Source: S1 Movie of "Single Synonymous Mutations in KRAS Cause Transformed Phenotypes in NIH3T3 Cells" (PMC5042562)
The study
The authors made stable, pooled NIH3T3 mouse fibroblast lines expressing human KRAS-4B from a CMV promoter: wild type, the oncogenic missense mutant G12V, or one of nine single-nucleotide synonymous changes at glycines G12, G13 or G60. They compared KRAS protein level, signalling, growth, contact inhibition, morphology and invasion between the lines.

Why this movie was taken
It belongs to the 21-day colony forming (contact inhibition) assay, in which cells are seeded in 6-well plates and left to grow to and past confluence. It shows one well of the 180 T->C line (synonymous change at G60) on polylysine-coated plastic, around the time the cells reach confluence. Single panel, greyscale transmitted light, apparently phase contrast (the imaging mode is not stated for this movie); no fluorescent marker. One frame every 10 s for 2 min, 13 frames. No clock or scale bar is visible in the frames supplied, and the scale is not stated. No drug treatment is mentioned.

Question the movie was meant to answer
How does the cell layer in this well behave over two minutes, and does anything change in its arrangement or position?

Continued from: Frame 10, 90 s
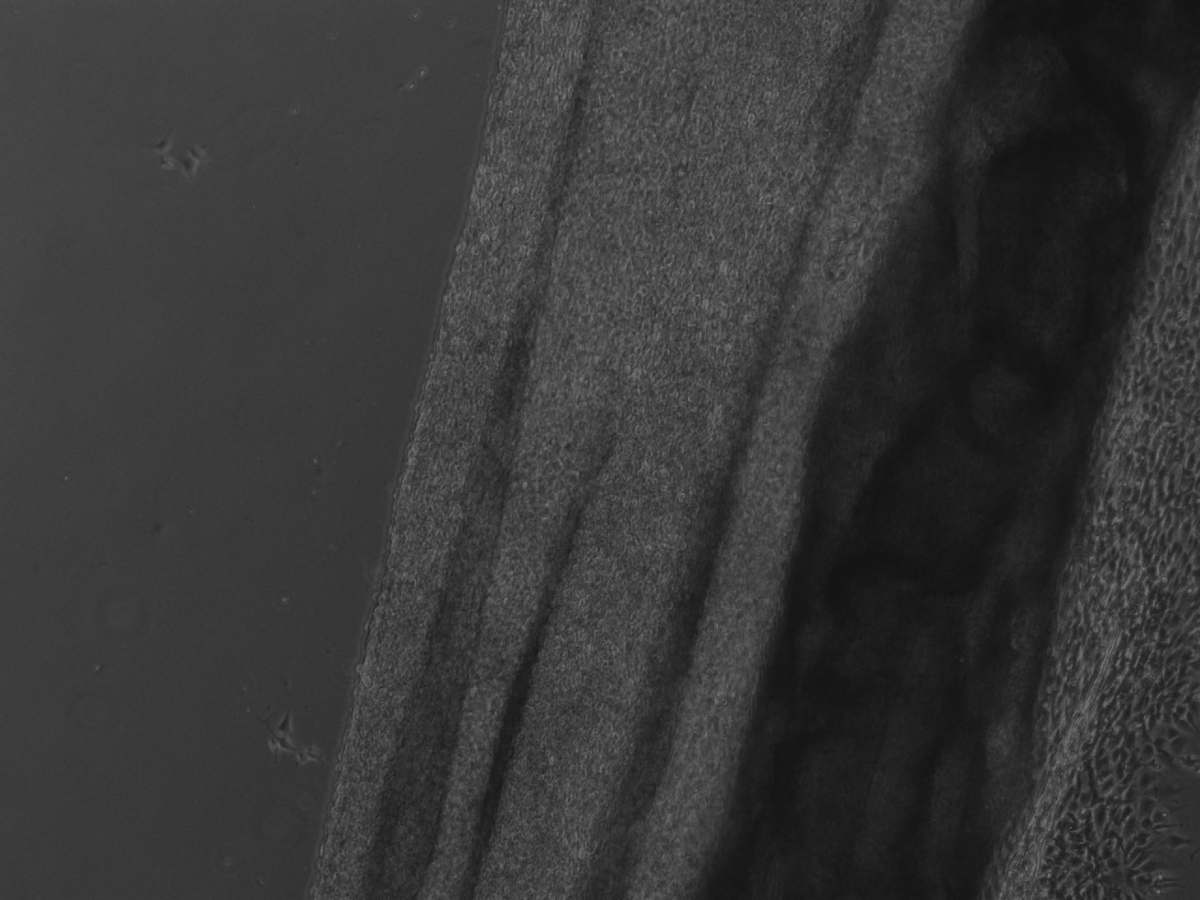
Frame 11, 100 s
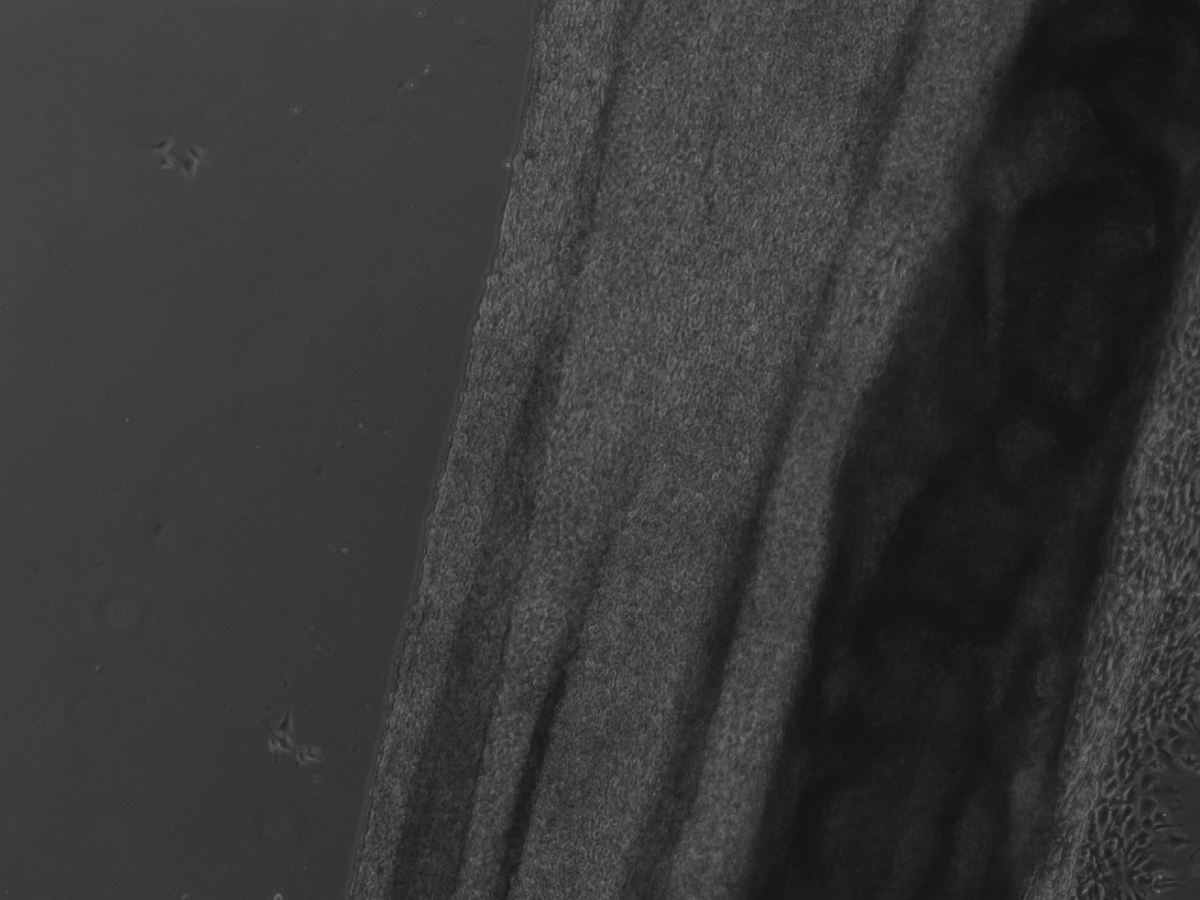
The sheet is still sliding as one connected piece but has slowed again, its front and trailing edge each advancing two to three cell widths at nearly constant length. The creases inside the thick band and the fold tips travel roughly as far along the front as forward. An oblique pull or push therefore explains this better than local actomyosin shortening.

The belt of aligned cells beside the front moves with the sheet by about two cell widths and encroaches on cells around the bare patch. Its far border has become sharp: within a few cells the motion falls from two widths to almost none, so adhesion probably now fails along a narrow line marked by the pleats. The belt has also narrowed, as the thick band advances over it faster than new cells come loose. The loosened cells move almost straight forward, however, with little of the sheet's motion along the front, so the thick band must be shearing past them or sliding over them. Peeling and local overriding can therefore occur together. Cells around the patch hold.

The remnants left on the exposed plastic stay fixed, so local adhesion can outlast links to the sheet.

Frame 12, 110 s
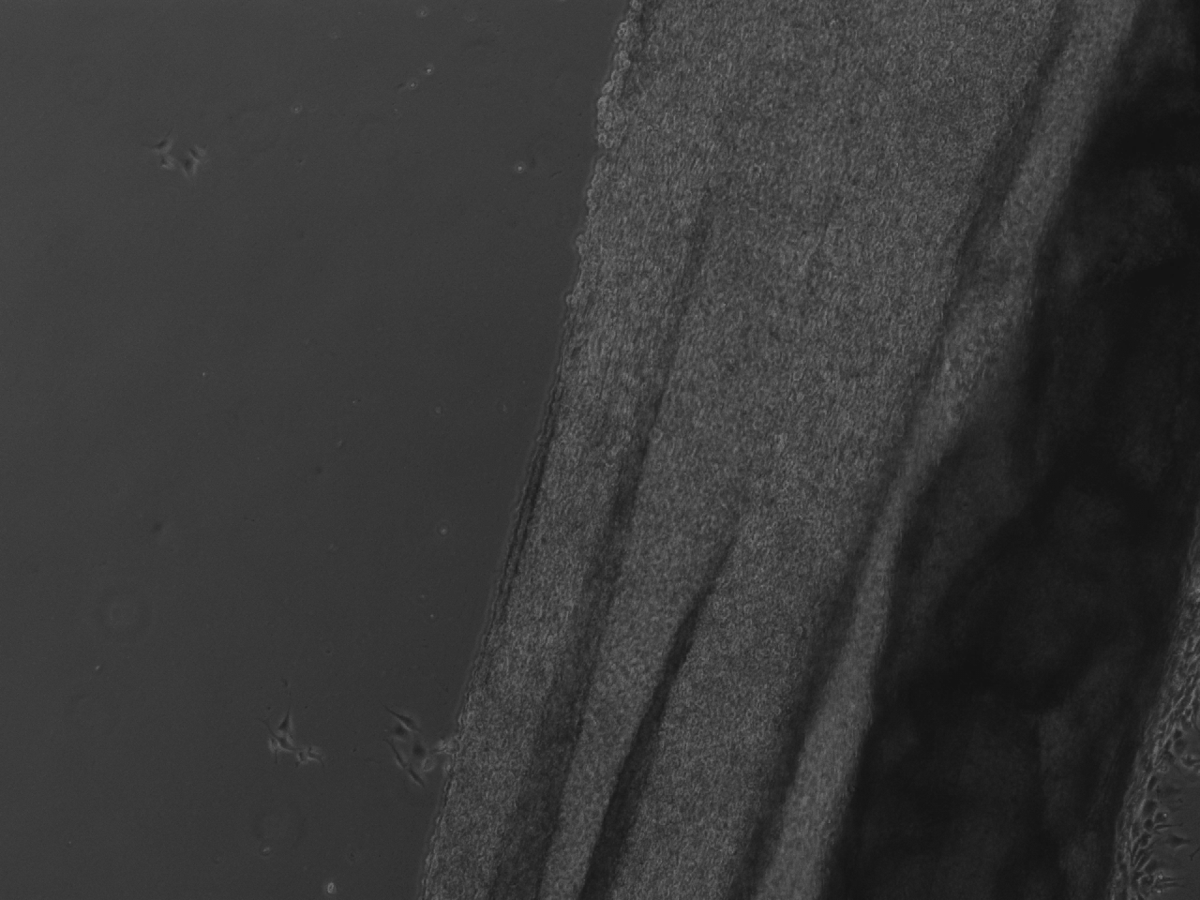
The sheet makes a larger slip, sliding obliquely as one connected piece: its front and trailing edge each advance about five cell widths, twice the previous step, with its length still unchanged. This unevenness fits adhesions ahead giving way in groups, or an outside pull or flow that comes in pulses; either acts on the sheet as a whole. Slack still shifts inside it: the pale strip behind the thick band narrows, and fine parallel lines reappear along part of the trailing margin, which is probably curling or buckling again.

The clearest new evidence is at that margin, where several elongated, spread cells emerge on the plastic. Some have the same positions and outlines as cells that stood at a bare patch at 0 s, so they kept their adhesions while the sheet tore free of them or slid over them. With only sparse groups left, peeling still fits better than passage over an intact layer.

Ahead, the narrow aligned zone advances with the front and closes on the bare patch, while at least one cell beside the patch holds its place. This fits loosened cells being pushed or dragged against neighbours that still grip; the thick band may also be riding over some of them.

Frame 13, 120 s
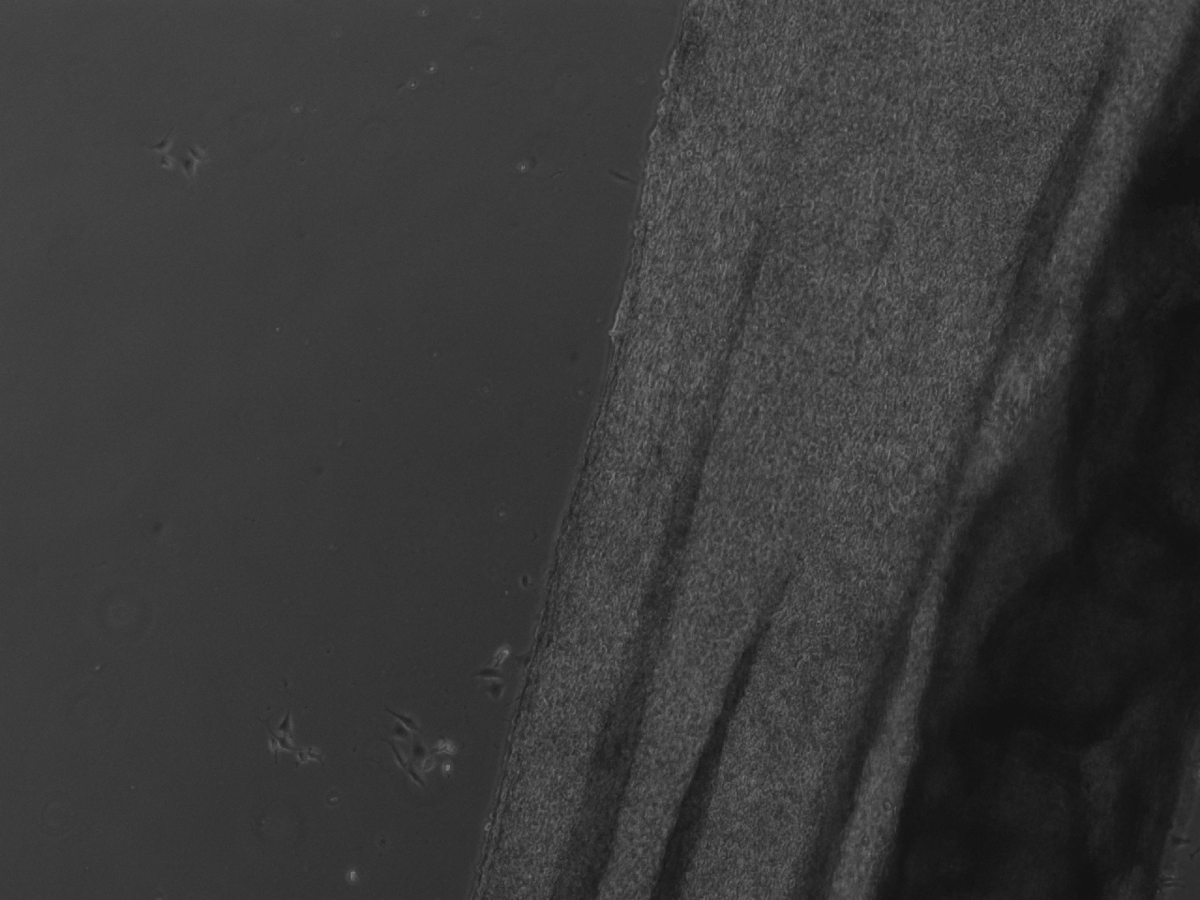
The detached sheet is still sliding obliquely as one connected piece when the movie ends. Its front and trailing edge advance three to four cell widths, less than the five of the previous step, and the motion along the front is now only about a third of the forward motion. Its length again barely changes, so an external pull or push, uneven in size and direction, still explains the motion better than local contraction.

The trailing margin uncovers further isolated cells, some elongated, some small and rounded, and fully clears the cluster that was emerging at 110 s. Several of the spread ones are the same cells, in the same places, that stood around bare patches at 0 s, and earlier ones stay fixed, so a few cells held their adhesions while most left with the sheet. The thick band has now nearly covered the last visible attached cells, so peeling versus overriding cannot be tested further there.

Over two minutes, the layer behaved as a tissue whose cell-cell or matrix links outlasted its grip on polylysine-coated plastic. Overcrowding may have built the tension, but without the other lines this cannot be attributed to 180 T->C KRAS.

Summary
NIH3T3 fibroblasts hold a layer in place by balancing integrin grip on the plastic against tension shared through cell-cell junctions, and probably matrix. At 0 s most of the layer was attached and nearly confluent, with a thick detached margin at one side. Between 10 and 30 s that margin swept inward, more than twenty cell widths in the last 10 s, far too fast for crawling or division; cells ahead did not move. By 40 s it had slowed, and its free trailing edge was in view with almost bare plastic behind, where cells had been attached at 0 s. The front stalled at 40-50 s, then from 60 s the layer ahead was squeezed, loosened and pleated. From 60 to 120 s the sheet slid obliquely at nearly constant length in uneven steps of about two and a half to five cell widths per 10 s. Stored tension could explain the early recoil; the later slide better fits a pull from tissue outside the field, or fluid drag, since floating specks drift with the sheet.

In other work, overcrowded NIH3T3 layers on polylysine-treated rubber also peel as sheets, often after shaking or a medium change, leave very few cells behind, and still shrink when actin remodelling is blocked (PMC13274700).

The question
The layer does not hold its place: it peels away as a connected, folded sheet and slides across the field, leaving sparse cells behind. The movie answers this clearly. The 0 s frame shows the attached layer; 20–40 s show the rapid sweep and trailing edge; 60–100 s show the layer ahead giving way; 120 s shows exposed cells still fixed in place, which excludes stage drift. The cause is answered only partly, because tension, fluid flow and disturbance of the plate cannot be separated. One well without wild-type, G12V or parental cells cannot link the behaviour to 180 T->C, KRAS level or lost contact inhibition.

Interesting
1. Several spread cells left behind at 120 s are the same individuals, in the same places, that stood in or beside bare patches at 0 s; many of their neighbours left with the sheet. Few neighbour links, or stronger adhesions, may have spared them. Confident of the match, unsure of the cause. Test: track cells from before detachment, with cadherin and paxillin labels.

2. Grip fails well ahead of the thick band. Cells beside the front shift by under one cell width up to 60 s, about two widths at 60–70 s and four to five at 70–80 s, while those more than about fourteen cells away hold. The belt between is compressed, aligned with the front and then wrinkled. Confident of the motion; whether it is pulled at a hidden fold or dragged by an overriding flap is unclear. Test: displacement tracking, traction force microscopy, and junction or matrix disruption.

3. The detached sheet has a grain roughly a third finer than the attached layer. Cells may shorten once grip is lost, or that region may have been denser, multilayered or out of focus. Confident of the difference, not the cause. Test: confocal imaging with blebbistatin, and cutting the layer in all lines.

